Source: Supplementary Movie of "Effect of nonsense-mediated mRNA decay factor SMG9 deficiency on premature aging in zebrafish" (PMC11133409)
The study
SMG9 is part of the nonsense-mediated mRNA decay machinery, which degrades aberrant transcripts. Mutations in human SMG9 are associated with heart and brain malformation syndrome. The authors made a CRISPR/Cas9 smg9 mutant line (smg9 oi7/oi7, a 10-base-pair deletion in the first exon, no Smg9 protein detected) and examined its organs, including the larval heart.

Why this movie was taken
To record the heart beating in live larvae at 6 days post fertilization. The fish carry the transgene cmlc2:EGFP, and the green EGFP signal outlines the heart. Filming was on a fluorescence microscope; the authors measured heart rate and contraction from pixel changes over time in the atrial region. The paper compares smg9 oi7/oi7 with smg9 +/+ larvae. The first and last frames each show one heart; the order of genotypes, and whether both are shown, is not certain from these frames. A title card is overlaid at the start. Frame interval, playback speed and scale are not given.

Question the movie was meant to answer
How does the heart beat in larvae with and without Smg9, in rate and in extent of movement?

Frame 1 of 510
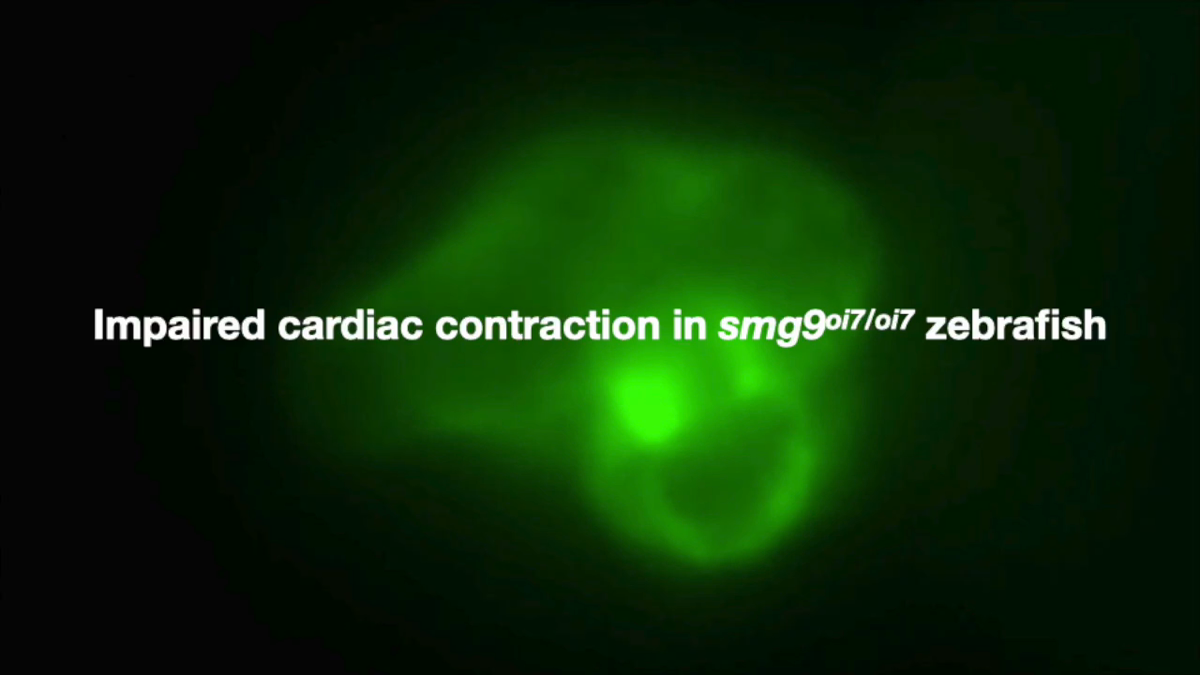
The larval zebrafish heart is a two-chambered pump, built from a thin-walled atrium that receives venous blood and a thicker, muscular ventricle that drives it out through the outflow tract. In a normal beat, pacemaker cells at the venous inlet start a wave of excitation. It crosses the atrium, pauses at the atrioventricular canal and then spreads through the ventricle, with calcium triggering sarcomere shortening in each cardiomyocyte. Here cmlc2:EGFP marks those cardiomyocytes, so the signal reports where the muscle is, not its calcium or electrical activity.

The experiment asks whether losing Smg9, and so probably weakening nonsense-mediated mRNA decay, changes the rate or extent of this pumping. A defect could arise in pacemaking, in the contractile machinery or from earlier faults in heart formation, and wall motion alone cannot separate these.

At this moment the myocardium surrounds an open lumen, seen as a brighter rim around a dim centre, beside a larger, diffuse labelled region. The intense patch at their border may be muscle seen through its thickness near the chamber junction. In this blurred widefield view I cannot securely name the chambers, and one still cannot show filling or contraction. The title announces impaired contraction in mutants, but does not establish this heart's genotype.

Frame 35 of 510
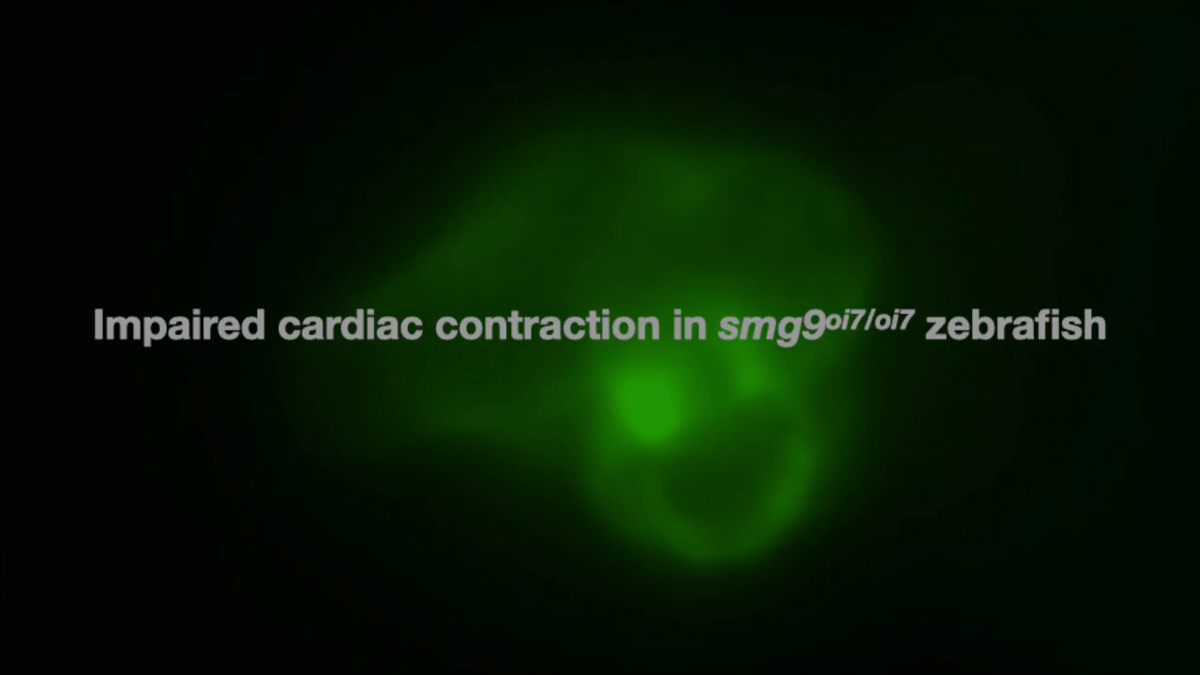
The heart shows no beat over this interval: the walls around the open lumen, the bright muscle near the presumed chamber junction and the larger labelled region all keep exactly the same shape and position in every frame. This should not be read as cardiac arrest or as the mutant's weak contraction. Zebrafish larval hearts normally beat about two to three times per second, and even a poorly contracting heart usually shifts a little, so a frozen outline means that a still image is being held behind the title.

The cardiomyocytes have not lost EGFP either. Their signal falls together with the title lettering over the last few frames, which points to an editing fade rather than bleaching or reduced cmlc2 promoter activity; EGFP is also too stable to disappear this way within a few beats. Rate, stroke extent and genotype therefore remain open.

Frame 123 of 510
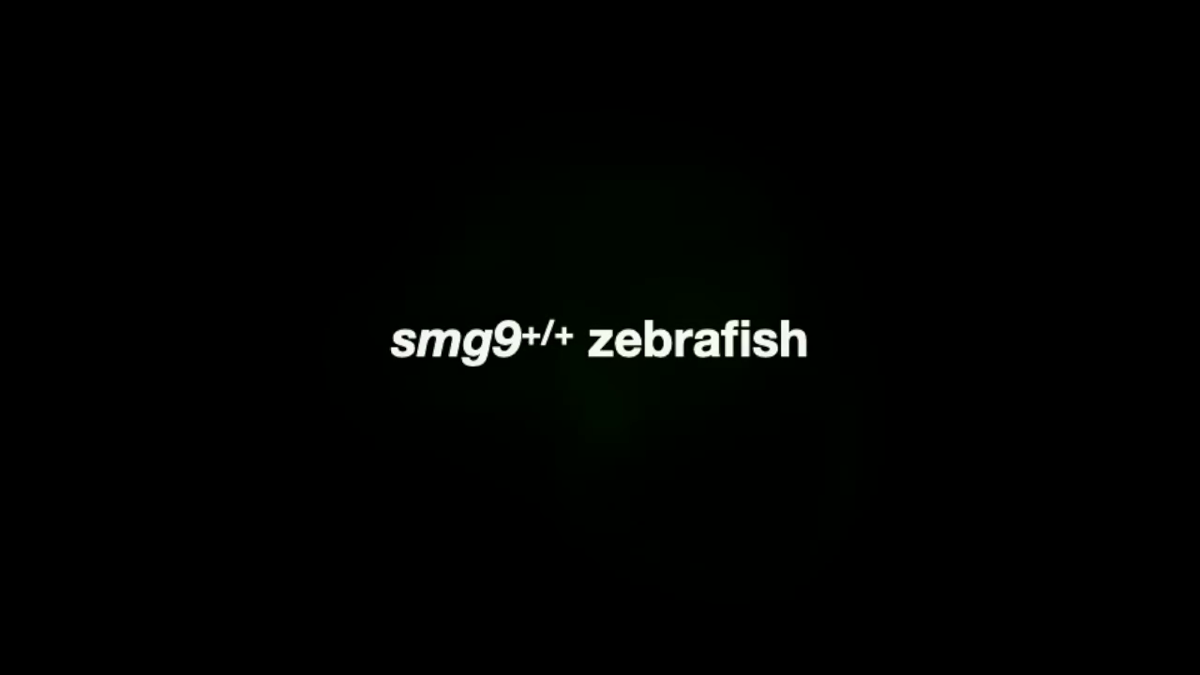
The wild-type heart is about to serve as the reference: the label now reads smg9+/+, and a very faint cmlc2:EGFP signal is emerging behind it, too dim to show chambers or motion. The earlier heart's signal vanished completely before this label, which supports an editing fade rather than EGFP loss. No heartbeat can be read over this interval, and the label probably identifies the heart that follows, leaving the opening still unassigned.

This larva should have intact Smg9. In other work, SMG9 with SMG8 binds and regulates the kinase SMG1, which phosphorylates UPF1 so that faulty transcripts are destroyed. Its cardiomyocytes therefore supply the baseline. If Smg9 loss slows pacemaking, the mutant should differ in beat interval; if it weakens sarcomere shortening or chamber structure, the atrial wall should travel less per beat. Both could occur together.

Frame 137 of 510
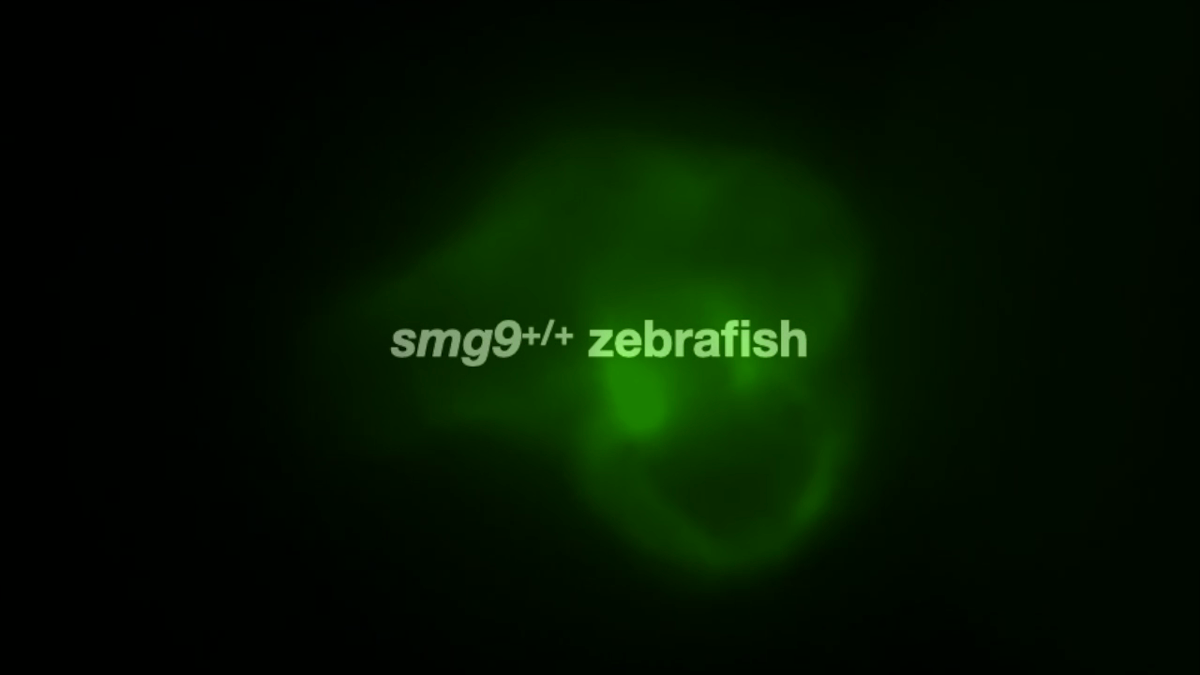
The wild-type heart is now visibly pumping, and two strokes fall within this interval. The open-lumen chamber is wide and thin-rimmed, then shrinks abruptly to about two-thirds of its width as its cardiomyocytes shorten together and squeeze the lumen, first between frames 124 and 126 and again between 133 and 135. By frame 137 it is already re-expanding, at much the same stage as at 128, which makes the cycle about nine frames. Without a frame interval this gives no rate. Ejection takes about two frames and refilling most of the rest, as expected when a synchronous twitch is followed by relaxation and inflow.

The larger region behaves reciprocally: its far border draws inward while the open chamber is full and moves outward as that chamber empties. This fits atrium and ventricle alternating, probably through atrioventricular delay, but does not show which is which. The rim looks thicker when contracted, as muscle gathers into a smaller shell; its brightening is partly the fade-in.

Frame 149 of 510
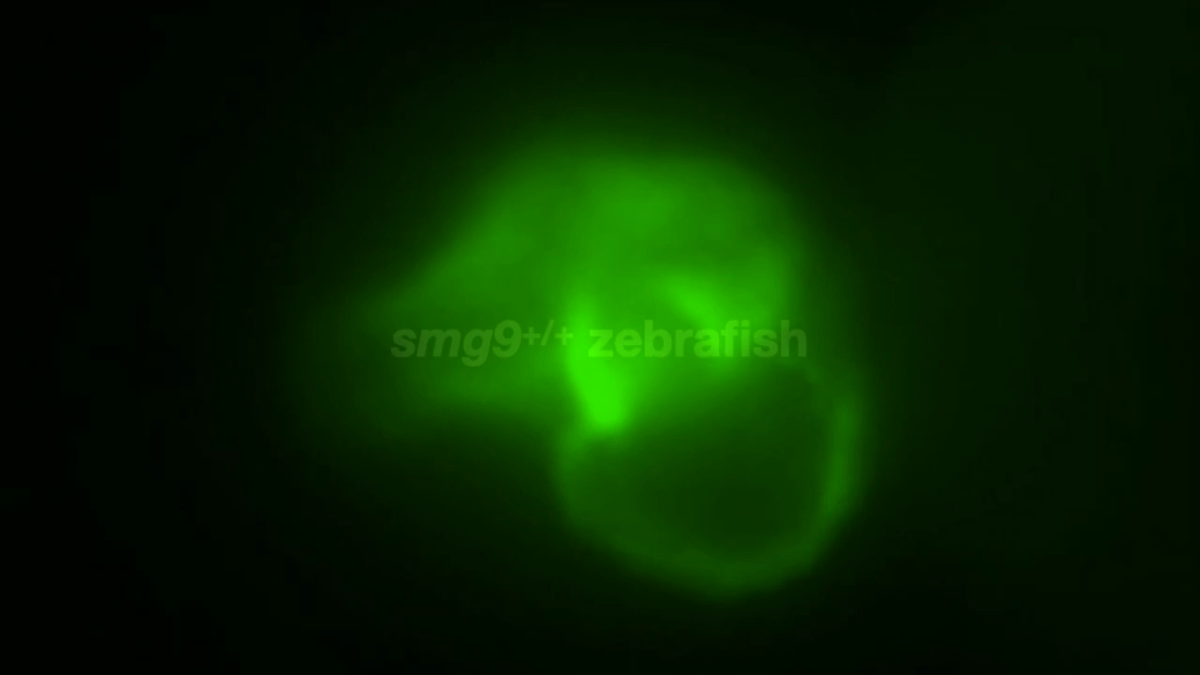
The wild-type heart completes another full stroke, and its beat repeats closely. The open chamber is fullest at frame 142 and smallest at 144, and it is still refilling at 149. The previous contraction was at 135, so the cycle is again about nine frames, which suggests steady pacemaking. Emptying takes only about two frames, whereas re-expansion is unfinished five frames later, consistent with a quick synchronized twitch followed by relaxation and filling. The chamber's width falls by about a third, as in the beat before.

The larger chamber remains out of phase, spreading outward at frames 143–145 and drawing in by frame 149. Its signal dims as it spreads, despite the fade-in, then brightens as it shrinks: EGFP-filled cardiomyocytes pack more tightly during contraction. The bright junctional muscle also changes shape, compact at frame 145 and elongated at frame 149, probably pulled by both chambers. This alternation would pass blood forward, but flow and chamber identity remain unseen.

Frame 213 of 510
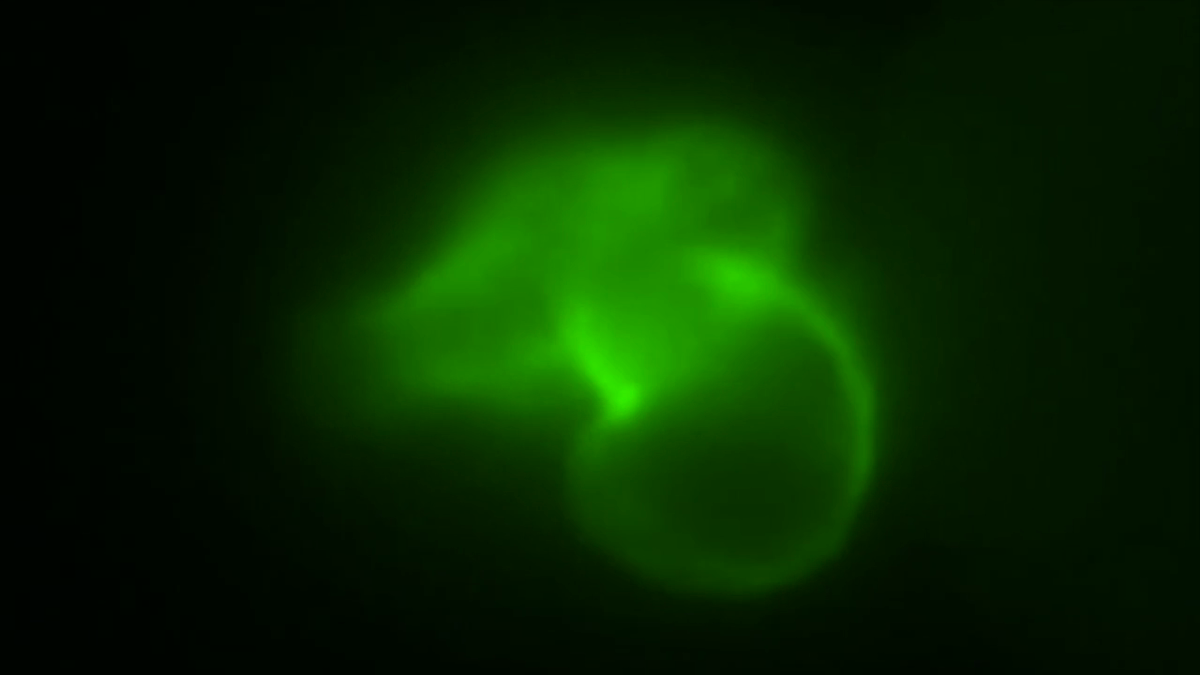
The wild-type heart keeps pumping steadily, with similar stroke extent from beat to beat. Frames 149 and 202 catch nearly the same refilling stage, as do 160 and 213 near full expansion; each pair is six beats apart, which fits a cycle of just under nine frames. Interval and stroke hardly vary over these beats, the chamber losing about a third of its width each time, which argues for regular pacemaking and constant filling.

The open chamber's lumen narrows to roughly half its width by frame 181, while its outer outline shrinks less because the shortening muscle thickens inward. At frame 170 the wall nearest the larger chamber's tapered side has moved in before the opposite wall, and the same order recurs in other beats, for example at 161 and 187. This hints at a contraction that travels across the chamber, though passive pulling or unequal tethering could also do this.

The larger chamber is smallest when its partner is fullest. Two bright bands flank their junction, drawing together at frame 181 and separating by 213, probably atrioventricular muscle seen edge-on.

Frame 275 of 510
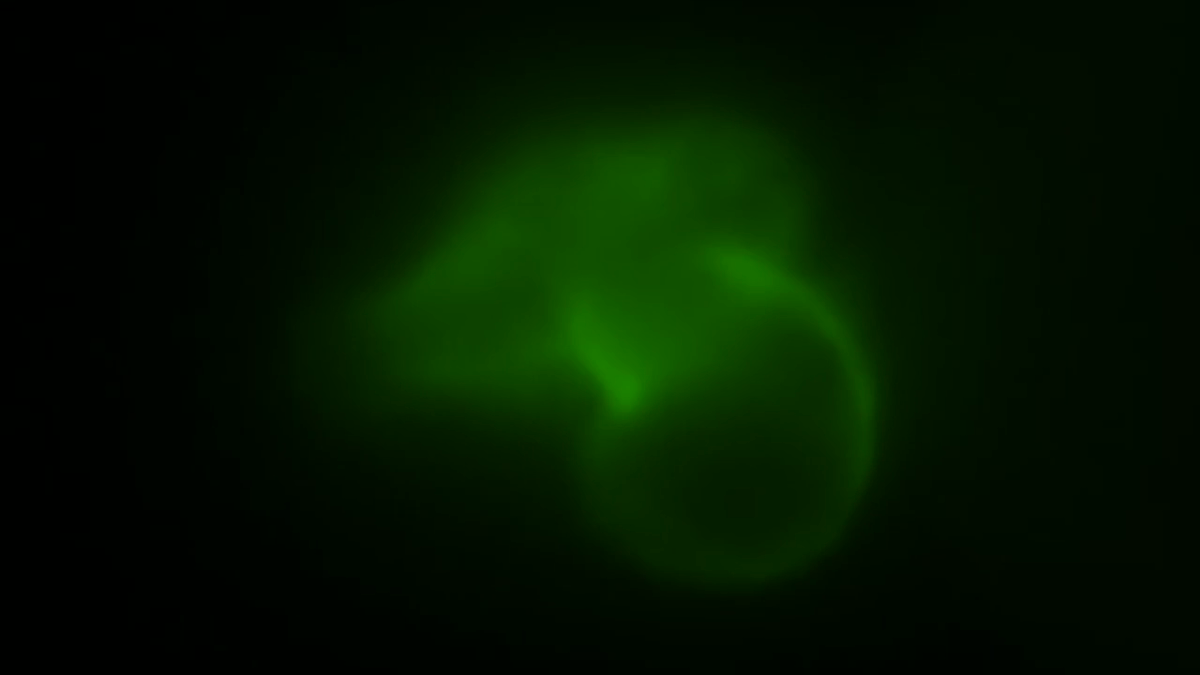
The wild-type heart keeps the same rhythm and stroke until its clip fades. It is near full expansion at both 213 and 275, which fits seven cycles of just under nine frames. The intervening frames come from different beats but sample successive phases: the open chamber is tightly contracted at 223, its lumen about half as wide, then widens progressively from 234 to 275. Emptying thus takes far less of the cycle than refilling.

The larger, tapered chamber expands and dims as the open one empties, then shrinks gradually while its partner refills. A thin-walled chamber that twitches quickly into a partner with slower, sustained contraction is probably the atrium, making the tapered chamber the ventricle, although blood flow is unseen. The bright junctional bands bunch together, then lengthen and separate, as atrioventricular muscle would if both chambers pulled on it. Ventricular shortening may help draw the atrium open. The uniform dimming by 275 is probably an editing fade, since the chamber is still fully expanded.

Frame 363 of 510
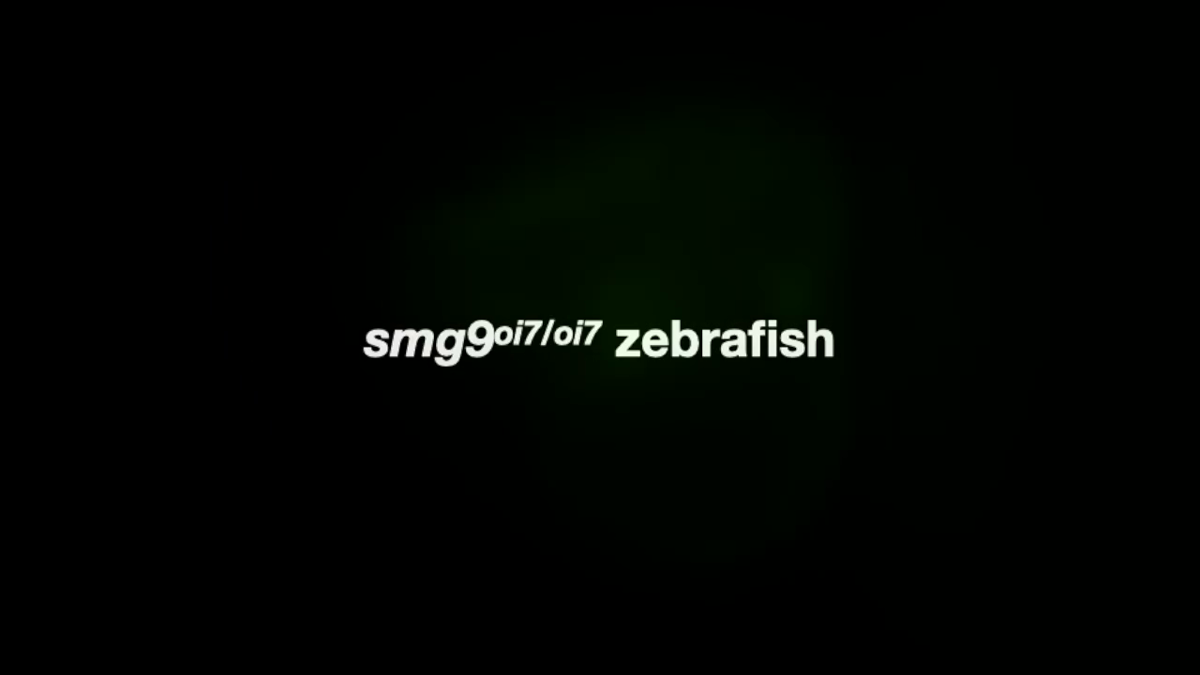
The mutant heart is about to be compared with the wild-type one, but no beat can be read yet. The label now reads smg9 oi7/oi7, and a very faint cmlc2:EGFP haze is just emerging behind it, too dim to show chamber size or motion. The dimness belongs to the edit and says nothing about EGFP expression in mutant muscle.

A 10-base-pair deletion shifts the reading frame, consistent with the absence of detectable Smg9 protein. Aberrant transcripts may therefore persist in these cardiomyocytes, although some decay could remain: in other work, SMG8 and SMG9 regulate the SMG1 kinase rather than carry out its catalysis. Maternally supplied Smg9 might also have supported early heart formation.

The wild-type benchmarks are a cycle of just under nine frames and a lumen narrowing to about half. Comparing cycle length is fair only if both clips share the same capture and playback speed.

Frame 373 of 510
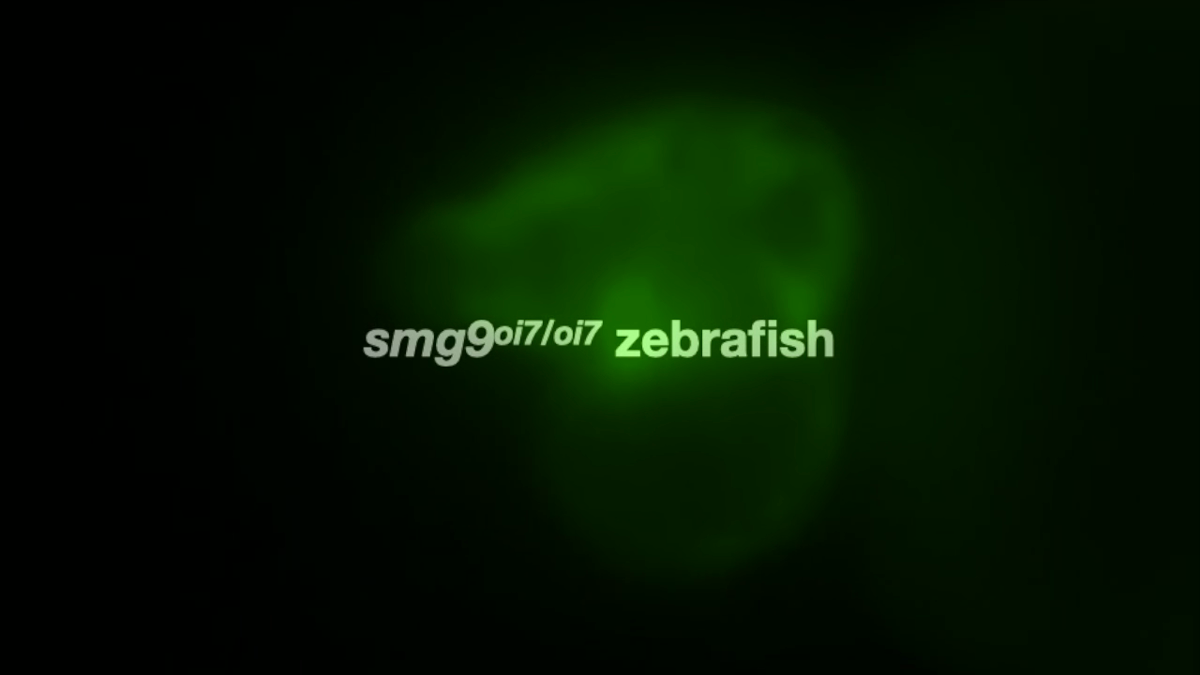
The mutant heart is beating, so cardiomyocytes without detectable Smg9 can still excite, shorten and relax. The thin-walled chamber, probably the atrium, is wide when it first appears at 363 and contracted by 365. It then refills from about 367 to its fullest at 372, and at 373 it has begun to contract again: its wall is already moving inward and its muscle is brighter. Two successive contraction starts fall just under ten frames apart, too few beats to call slowed pacemaking.

The contracted outline is roughly a quarter narrower than the full one. The wild-type atrium narrowed by about a third, so the mutant's stroke looks smaller in this direction, but the faint first frames make this provisional.

The tapered, presumed ventricle is broad at 366 while its partner is small. Its narrow end then draws inward, its opposite wall follows by 370–371 as the atrium refills, and the chamber spreads again at 373 as the atrium contracts. The atrium therefore still leads and the ventricle follows. The junctional muscle is elongated at 370–371 and moves toward the atrium at 373, as both chambers tug on it. Overall brightening belongs to the fade.

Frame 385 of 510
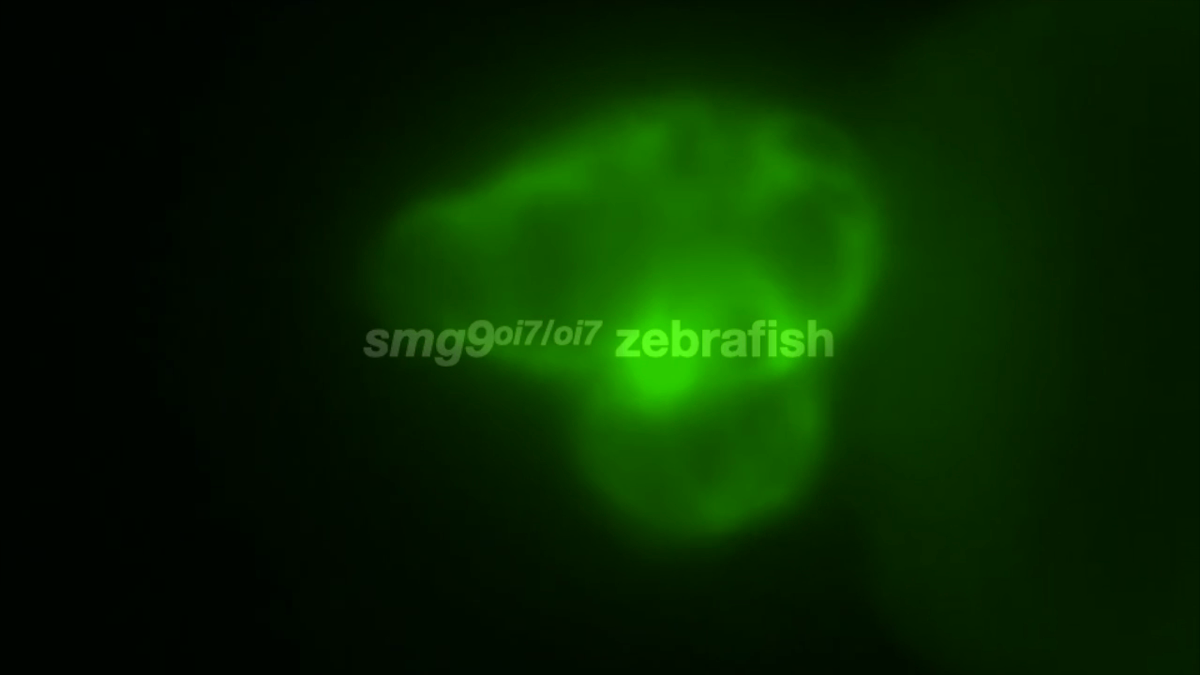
The mutant heart completes a full beat and starts the next, so its pacemaking and conduction repeat in order. The presumed atrium shuts within two frames of 372–373, stays small and slack through about 377, then refills to its widest at 382 and has contracted again by 384–385. With the earlier contraction at 365, this puts the cycle just under ten frames, about a tenth longer than the wild type's if both clips share timing.

The outline narrows by nearly a quarter, again less than the wild type's third. This hints at weaker shortening across the chamber, but one fish and so few beats cannot prove it.

At 376–378 the atrial wall looks angular and creased, probably thin muscle going slack before inflow stretches it; the wild-type atrium stayed rounded and widened straight away. The ventricle's narrow end has by then drawn in, while its opposite wall lags until 379–381. That order lies within the ventricle; it is the atrium contracting before the ventricle that supports preserved atrioventricular conduction. Junctional muscle spreads during ventricular contraction, then gathers as the atrium contracts by 385.

